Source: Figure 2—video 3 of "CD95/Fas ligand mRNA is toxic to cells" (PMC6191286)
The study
The authors use lentiviruses to express CD95L mRNA, or short hairpin RNAs (shRNAs), in cultured human cancer cell lines and follow cell growth, morphology and gene expression, to test what the mRNA itself does to cells, apart from the protein it encodes.

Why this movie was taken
It is one of four movies comparing cell morphology under different infections. It shows parental (wild-type) HeyA8 human ovarian cancer cells infected with pLKO-shScr, a control shRNA (the name indicates a scrambled sequence); its partner movie shows the same cells with shL3, an shRNA derived from CD95L. Single panel, phase contrast in grey, no fluorescent marker; the paper's live imaging used an IncuCyte ZOOM with a 10x objective. The field is 1.70 x 1.27 mm; scale bar 300 µm. The printed clock runs from day 4, 21:00 to day 5, 15:00 (18 h), apparently counted from infection. The file has many repeated frames and only about 9 distinct images.

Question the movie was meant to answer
What do the shape, number and condition of cells carrying the control shRNA look like over this period, for comparison with the other infections?

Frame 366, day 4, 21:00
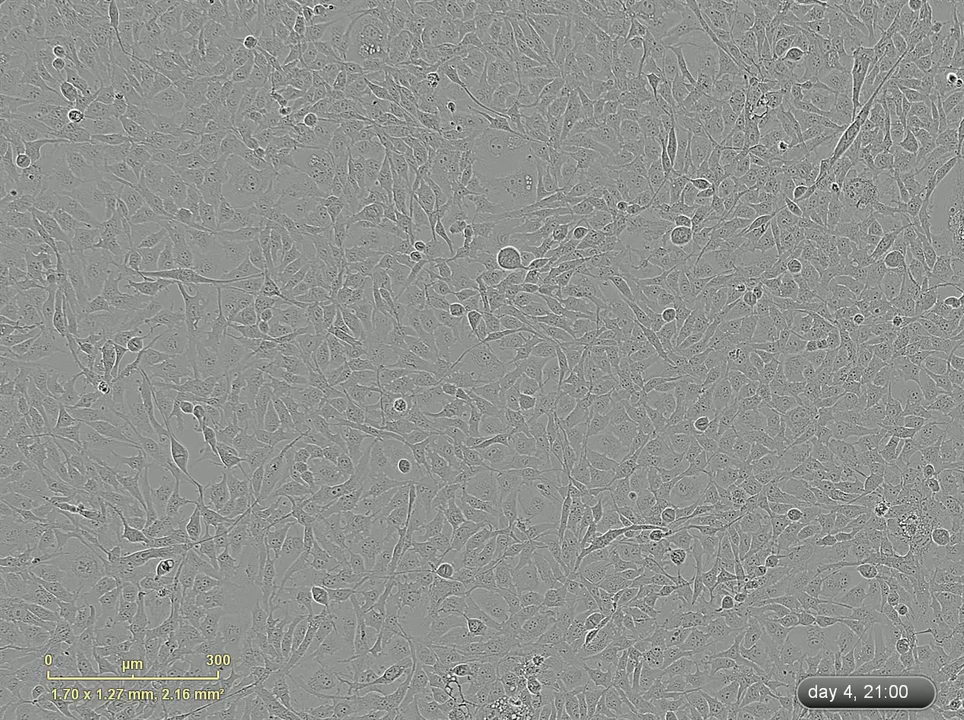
HeyA8 ovarian cancer cells spread on plastic through adhesions and actin, then round up to divide, so a healthy culture fills its dish. The pLKO lentivirus inserts a hairpin gene into their genome. From other work, Dicer trims such hairpins into short RNAs, which load into the Argonaute-containing RISC complex and silence matching mRNAs. The scrambled hairpin should engage this machinery without an intended target, so this culture serves as the baseline for shL3.

Almost five days on by the clock, the cells have formed a nearly confluent sheet. Most are flat and tightly packed, polygonal or spindle-shaped, with visible nuclei and nucleoli, and only small gaps remain between them. The same field held only scattered cells at the start of the clock, so the carriers of the scrambled hairpin have kept proliferating. That does not show how many survived infection: in the group's earlier work pLKO-infected cells were selected with puromycin (PMC5655136), so early losses may precede the film. Scattered round cells are probably mostly in mitosis; one in the close-up has a dark central bar that may be a metaphase plate. Rounding alone could also mean loosening or early death. Small, dark, shrunken bodies and fragment clusters suggest a low background of death, and a few very large, granular cells may be polyploid or stressed. Later frames can test whether the round cells divide and respread or break apart.

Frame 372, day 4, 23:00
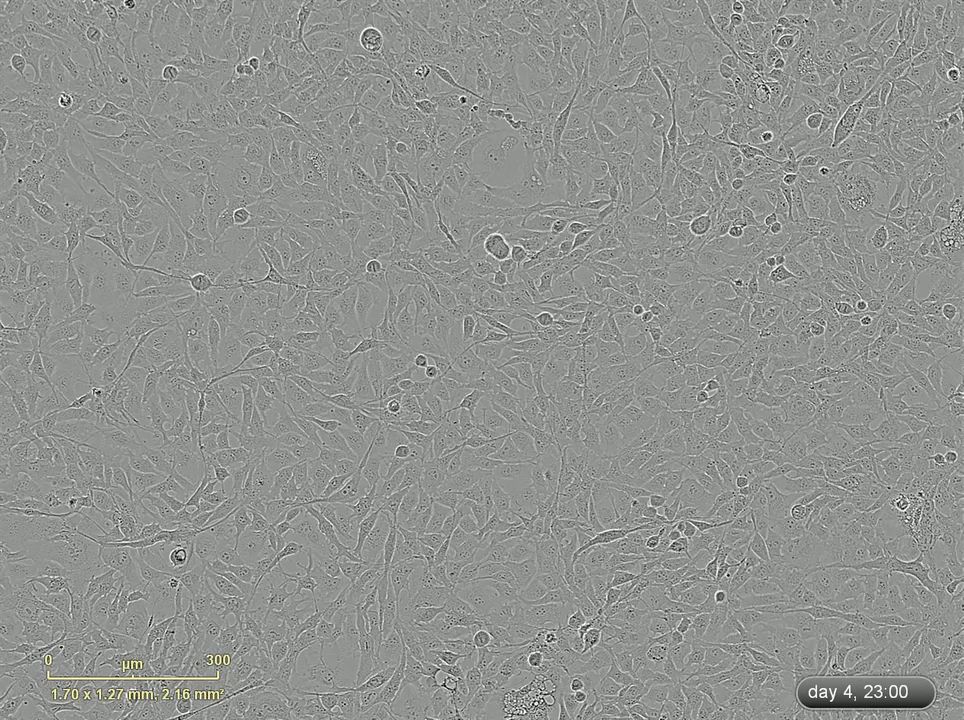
The culture is still dividing. In two hours many of the earlier round cells have gone from their places, and touching pairs of small, equal round cells have appeared across the sheet. These are probably new daughters that have finished cytokinesis but not yet reflattened. One pair lies near where the cell with the central bar was, which fits that cell having divided, although two hours between images is too long to prove descent. This supports reading much of the rounding as mitosis.

Two unusually large round cells appear to persist near their earlier positions without splitting, though one is now oval. They may be polyploid cells delayed in mitosis, or cells that have rounded for another reason. The very large granular cells also remain. One at the lower edge, cut by the field edge two hours ago, now lies more fully in view; it was already packed with vesicles, so its foamy look is not new, though some vesicles now look larger. The flat cells have shifted and changed shape, but the sheet stays nearly continuous, with no wave of shrinkage or detachment, so death remains at background level alongside division.

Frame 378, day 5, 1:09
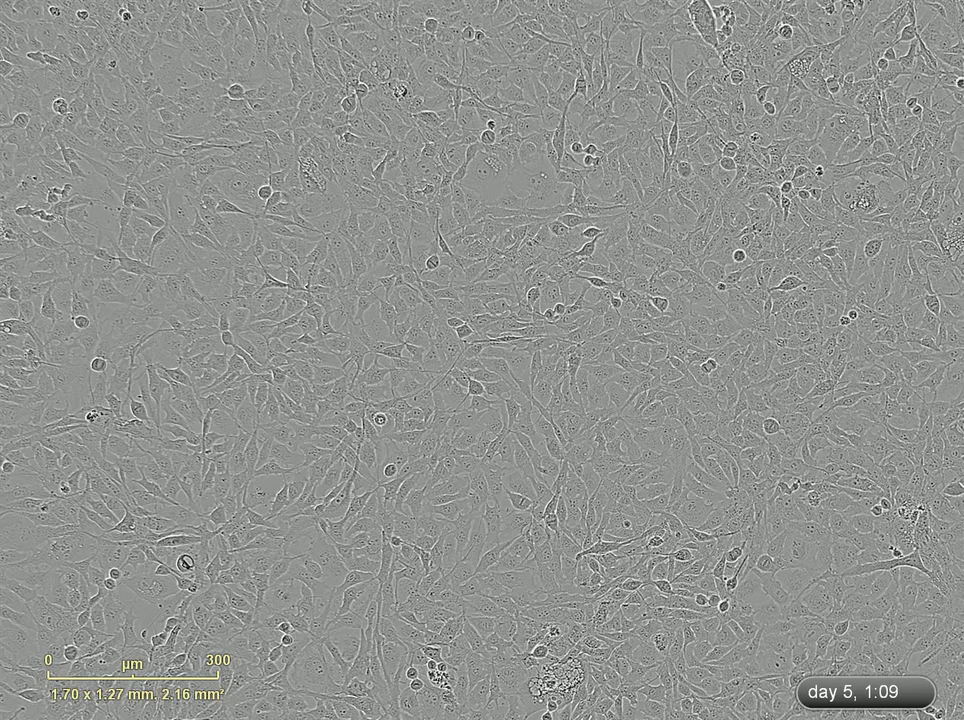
The culture keeps dividing. One cell in the close-up is pinched between two parallel dark bars, probably separated chromosome sets in late anaphase or telophase, when the actomyosin ring draws the cell in two. Above it, cells have crowded around a point where the processes of several neighbours already met two hours ago. Two small adjacent cells there may be new daughters, but others are tapered and still attached, so contraction has probably drawn part of this group together. Fresh round cells elsewhere suggest a steady supply entering mitosis.

The two large round cells I read as possibly delayed are no longer at their sites, so a lasting arrest is not supported; they may have divided, flattened or floated away.

Death also continues locally: near the lower edge, a cluster of dark, granular bodies lies about where a cell was blebbing, which fits that cell fragmenting, and a granular, shrunken body lies by the left edge. The foamy giant cells persist, and the surrounding sheet remains nearly continuous, so these losses are scattered rather than culture-wide.

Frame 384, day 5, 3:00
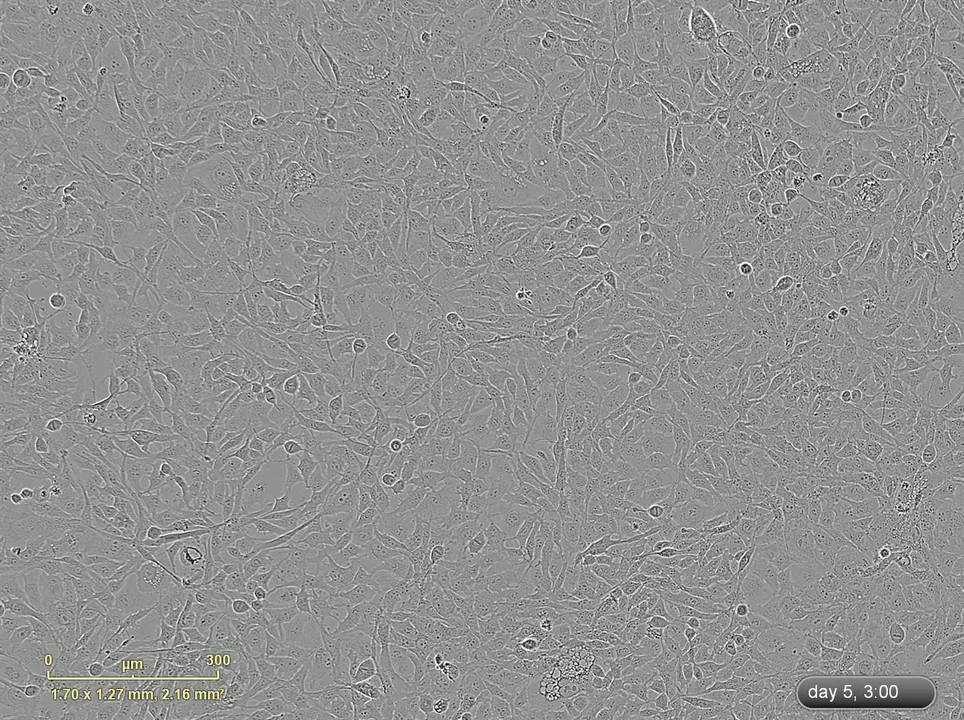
Division and scattered death both continue, and the persistence of rounding helps tell them apart. In the close-up, a touching pair of smooth, equal round cells has appeared in flat sheet, so its parent probably rounded and divided within about two hours. The cell that was pinched in late mitosis is no longer at its site and only flatter cells lie there, as expected if its daughters reattached and respread.

By contrast, a pair of dark, granular round cells stays almost in place without flattening, which fits dying cells better than new daughters. The crowded group above now has elongated cells tapering toward one point, as expected if contraction is gathering them, and it includes a granular, fragmented-looking body. By the left edge a cluster of refractile fragments has formed where a granular body lay, probably another cell breaking up.

Near the lower edge, the foamy giant holds a grape-like mass of large vesicles beside a clear nucleus with two large nucleoli. Its vacuoles have probably swollen or fused around the nucleus, while the cell itself stays spread and attached. Elsewhere the sheet stays nearly continuous, so the control infection still shows no culture-wide collapse.

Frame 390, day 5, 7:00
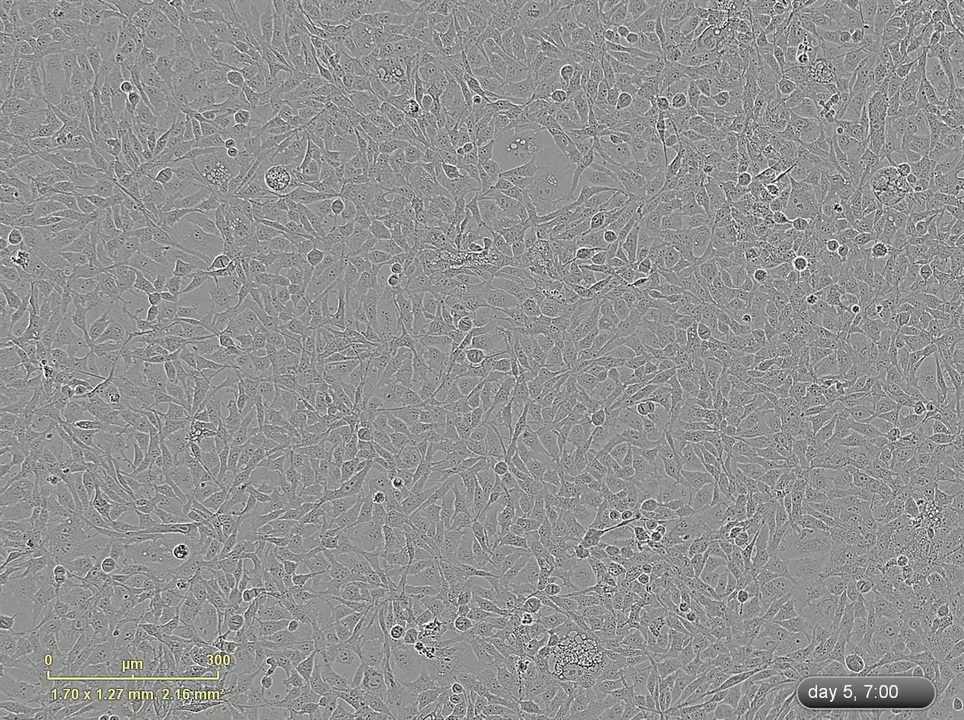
The control cells are still entering and completing mitosis despite crowding. In the close-up, several fresh round cells carry a single dark bar, probably a metaphase plate, and one near the lower left holds two parallel bars, as in anaphase. The smooth pair I read as daughters is gone and flat cells occupy its site, which fits respreading. The four-hour gap prevents direct tracking.

Dark, shrunken bodies still lie near the granular pair's earlier place, now farther apart and unspread, which strengthens the case for death. The crowded group above has thinned, leaving flatter cells among granular material.

The foamy giant at the lower edge is still attached and more evenly rounded in outline, with its nucleus still visible beside the vesicles, so a vacuolated giant can change shape over hours without breaking up. Another granular giant, at upper left, has probably rounded into a compact, vesicle-filled ball, though whether it is dying is unclear. The surrounding sheet remains nearly continuous.

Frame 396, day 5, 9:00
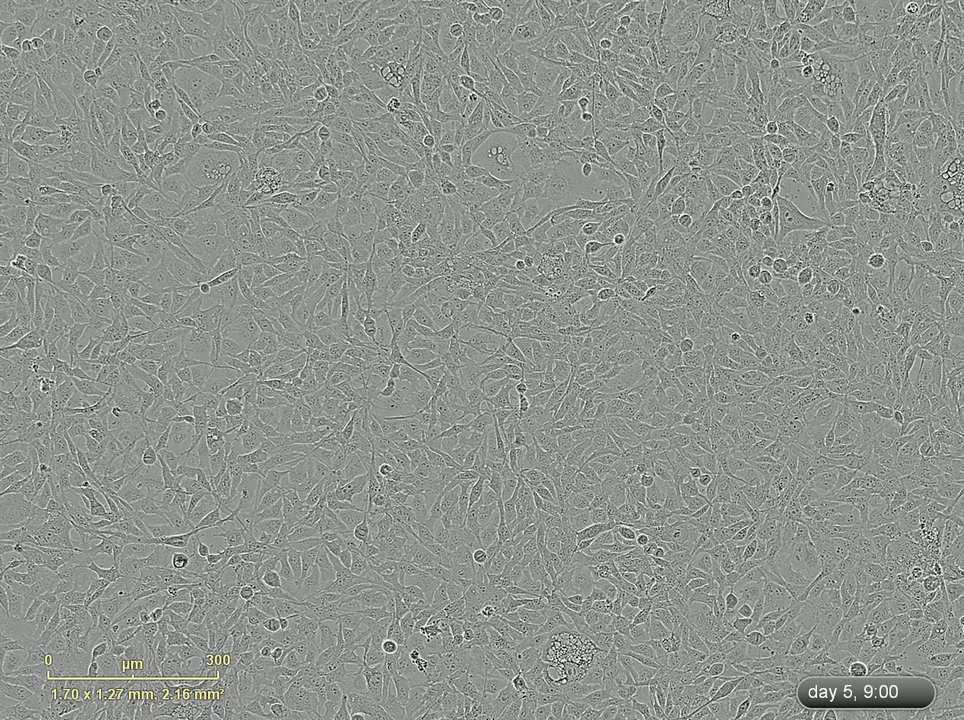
Division continues at close to a balance between rounding and respreading. The cell that held two parallel bars is no longer round and its site is now flat sheet, as expected if its daughters reattached. A new group of round cells, one with a metaphase-like bar, sits below the crowded area. That area again holds several small round cells, either daughters or loosened cells resting on the sheet. Beside it a smooth clearing has opened and a broad flat cell now has concave edges, probably from local retraction.

The giant cells are changing most. Several now hold fewer, coarser vesicles, probably because vacuoles swell or fuse. The compact ball at upper left has become irregular, and another near the right edge has lost its round outline. Both remain attached, so rounding in these giants was not stable, though loosening could also be early breakdown. The dark bodies near the granular pair's site still have not spread, which supports death.

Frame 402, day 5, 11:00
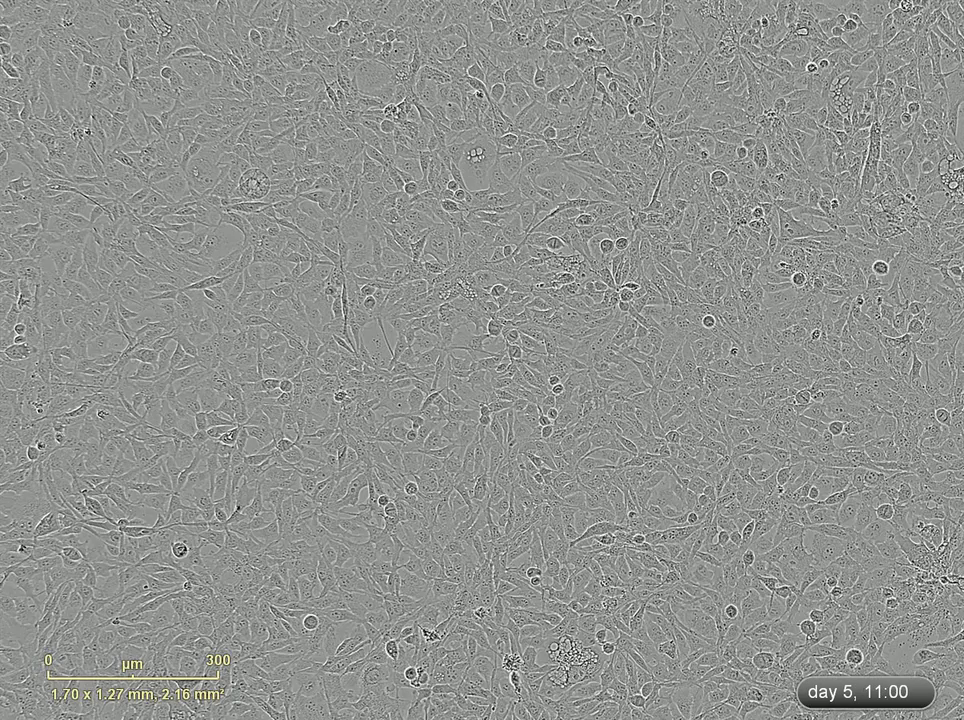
The control cells keep dividing, with no sign that crowding or the scrambled hairpin has stopped entry into mitosis. Most of the round group below the crowded area is gone and its site is largely flat, fitting respreading, while new round cells elsewhere carry metaphase-like bars. At the close-up's lower left, a touching pair, each with a dark bar, is probably at telophase. A large round cell toward the right, about 26 µm across, has stayed round and unsplit since 7:00, so it may be delayed in mitosis or loosening. The dark round body at the far lower left of the field is different: it has been there since day 4, 21:00, holding at first a large clear vacuole inside a dark crescent, so it is more likely a dead, dying or engulfed cell than a mitotic one.

The clearing beside the concave cell has shrunk as neighbours moved in, so that retraction was local and repairable. Cells elsewhere now converge on points, probably pulled by actomyosin tension.

The upper-left giant is a compact ball again, so its irregular shape was not breakdown. The lower-edge giant has a more irregular outline as its vesicles regroup around an intact nucleus, and a granular body beside it, near where a dark retracted cell lay two hours ago, suggests another scattered death.

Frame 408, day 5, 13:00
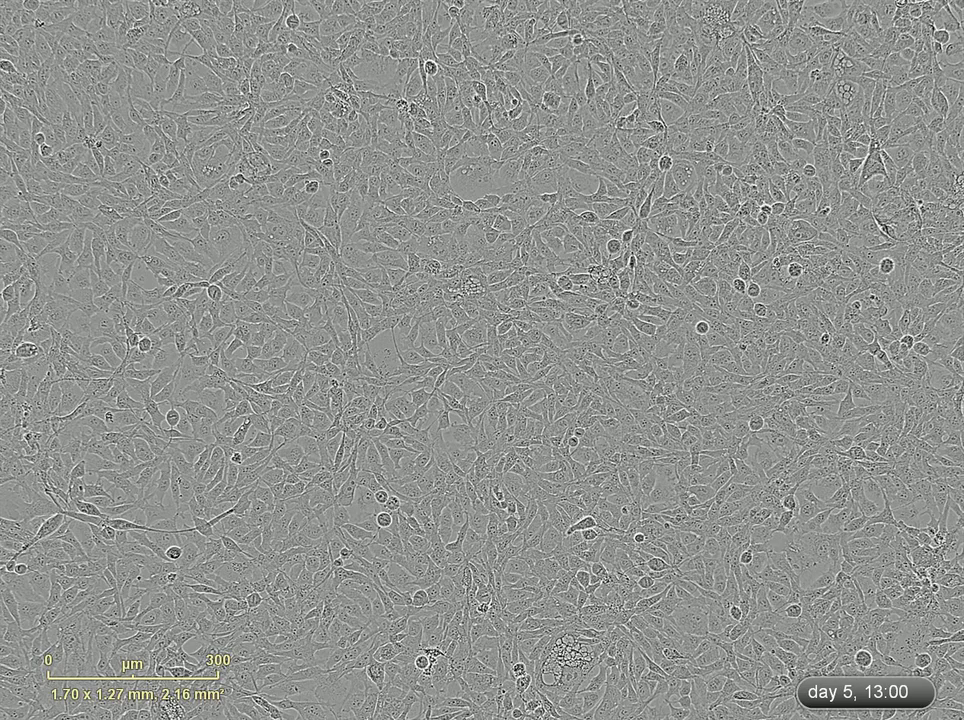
The control cells still divide, but several round cells now look unlike normal mitoses. In the close-up, three cells with metaphase-like bars have gone and flat cells fill their sites, fitting division and respreading. A new round pair lies where the sheet was flat, probably daughters. By contrast, the large round cell toward the right and a few others remain round near their places after two hours, the large one for about six hours in all. The large one and a neighbour have turned mottled inside, which suggests prolonged mitosis or early death, though nothing has fragmented. The dark body at far lower left also persists, as expected of a dead or engulfed cell.

The lower-edge giant has regained an even, rounded outline packed with large vesicles around its nucleus. The upper-left giant has lost its ball shape again, so these cells repeatedly change shape.

The earlier rosette has loosened, while near the right a tall granular cell has shortened into a pointed, triangular form with concave edges, flanked by drawn-in neighbours. Contractile tension therefore probably shifts as neighbours move, without tearing the sheet.

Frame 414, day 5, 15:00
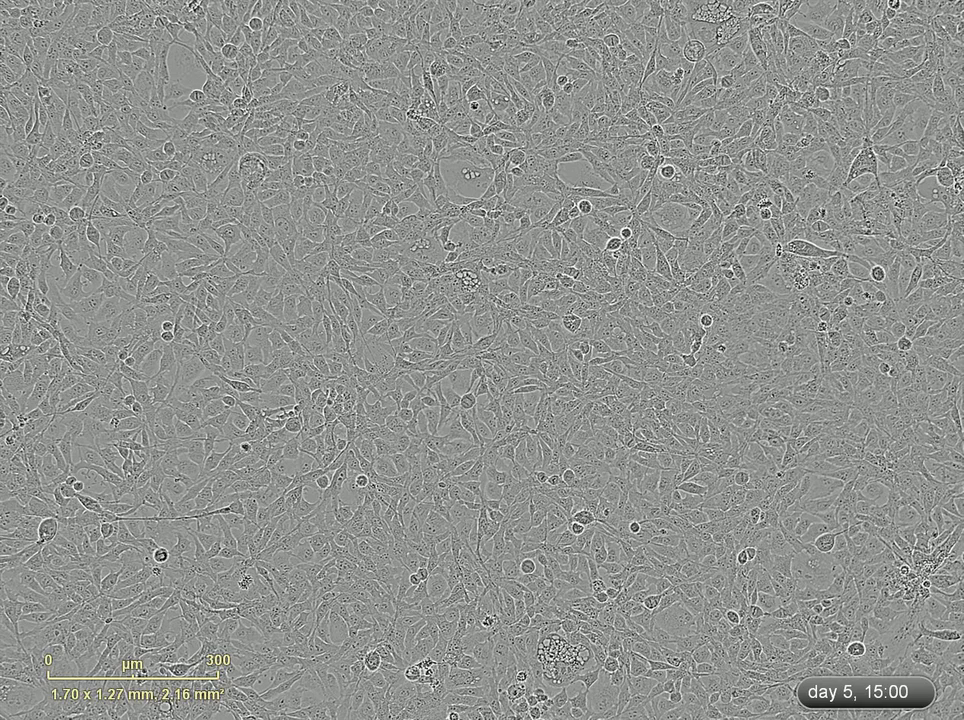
The control culture ends as a crowded, nearly continuous sheet in which division and scattered death coexist. In the close-up, the round pair has gone and flat cells occupy its site, which fits daughters respreading, and an oval cell elsewhere has a thin central bar, possibly a metaphase plate.

The persistent round cells now differ. A granular, broken-up body lies where the mottled neighbour was, so that cell probably died, though two hours without tracking leaves its identity uncertain. The large round cell is still round and unsplit after about eight hours, so mitotic delay and loosening are both still possible. The dark body at far lower left has neither divided nor respread in 18 hours, which fits death or engulfment better than mitosis.

The lower-edge giant keeps its vesicle-packed outline and nucleus and the upper-left one is rounded again, so vacuolation does not mean prompt death. Of the smooth clearings near the top, the one containing vacuoles has been there since day 4, 21:00, with nuclei and vesicles in thin cytoplasm, so it is a thinly spread giant cell rather than a gap; its neighbour has become more sharply bordered since 13:00, probably by local retraction. Over 18 hours, the scrambled hairpin has produced no visible culture-wide collapse.

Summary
HeyA8 cells spread on plastic through adhesions and actin, round up to divide, then reflatten. The lentivirus should also make them express a scrambled hairpin. From other work, Dicer processes such hairpins and RISC loads them; nothing here reports that.

The file itself begins at day 0 with scattered cells. Textured, cell-covered area rises from about 7% to 25% by day 2, 7:00, 79% by day 3, 23:00 and 97% by day 4, 21:00, where these notes begin. By day 5, 15:00 the sheet looks more crowded, with smaller, closely packed cells. New round cells, metaphase-like bars and touching pairs appear through the movie. Many are replaced by flat cells within two to four hours, which fits mitosis and respreading. Small granular bodies show scattered death, for example near the lower edge at day 5, 1:09.

Granular giant cells hold coarse vesicles, the lower-edge one from the start and others more clearly from 7:00 to 9:00, yet several stay attached while changing shape. The vacuole-containing clearing near the top is a thinly spread giant cell, present throughout.

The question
Control cells are mostly flat, polygonal or spindle-shaped, tightly packed and still dividing, with scattered death and a minority of vacuolated giants. The movie answers clearly for shape and general condition: day 4, 21:00 gives the starting state, day 5, 7:00 and 11:00 show continuing mitosis, and 15:00 shows a surviving, crowded sheet.

For number, cover shows strong growth up to confluence, then saturates at 97 to 98%, so the later rise in density is visible but uncounted. In the shL3 partner movie cover is only about 31 to 36% over the same hours, with few round cells and many enlarged, flattened or vacuolated ones, so the contrast is large. The movie cannot show that the scrambled hairpin is harmless, since no uninfected cells are shown. Losses before filming would also be missed: in the group's earlier work pLKO-infected cells were puromycin-selected (PMC5655136). It does provide a usable morphological baseline.

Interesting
1. Giant cells fill with coarse vesicles but persist; the lower-edge one is recognisable from day 4, 21:00 to day 5, 15:00, and its nucleus with two large nucleoli stays visible from 3:00. Vacuolated giants also occur in the shL3 movie, so they are not peculiar to either hairpin. They may be polyploid cells with swollen macropinosomes or lysosomes. I am fairly sure of the vacuolation and unsure of its cause. Dextran uptake, LAMP1 and DNA staining, with uninfected controls, would test this.

2. A dark round body at far lower left stays near the same place in every image from day 4, 13:00 to day 5, 15:00, about 26 hours, far too long for ordinary mitosis. Around 21:00 to 3:00 it holds a large clear vacuole inside a dark crescent. It could be dead, or engulfed by a neighbour: in entosis the inner cell lies in a large vacuole and the outer nucleus becomes crescent-shaped (PMC10907354). Its persistence is likely, its identity uncertain. Imaging every few minutes with H2B and membrane markers would separate these.

3. Near the lower right, flat cells have drawn toward granular material by 11:00 and 15:00, where a granular giant lay at the start. Neighbours may be contracting around a failing giant or clearing its remains. This is a tentative reading; actin and myosin imaging, a death dye and myosin inhibition would test it.

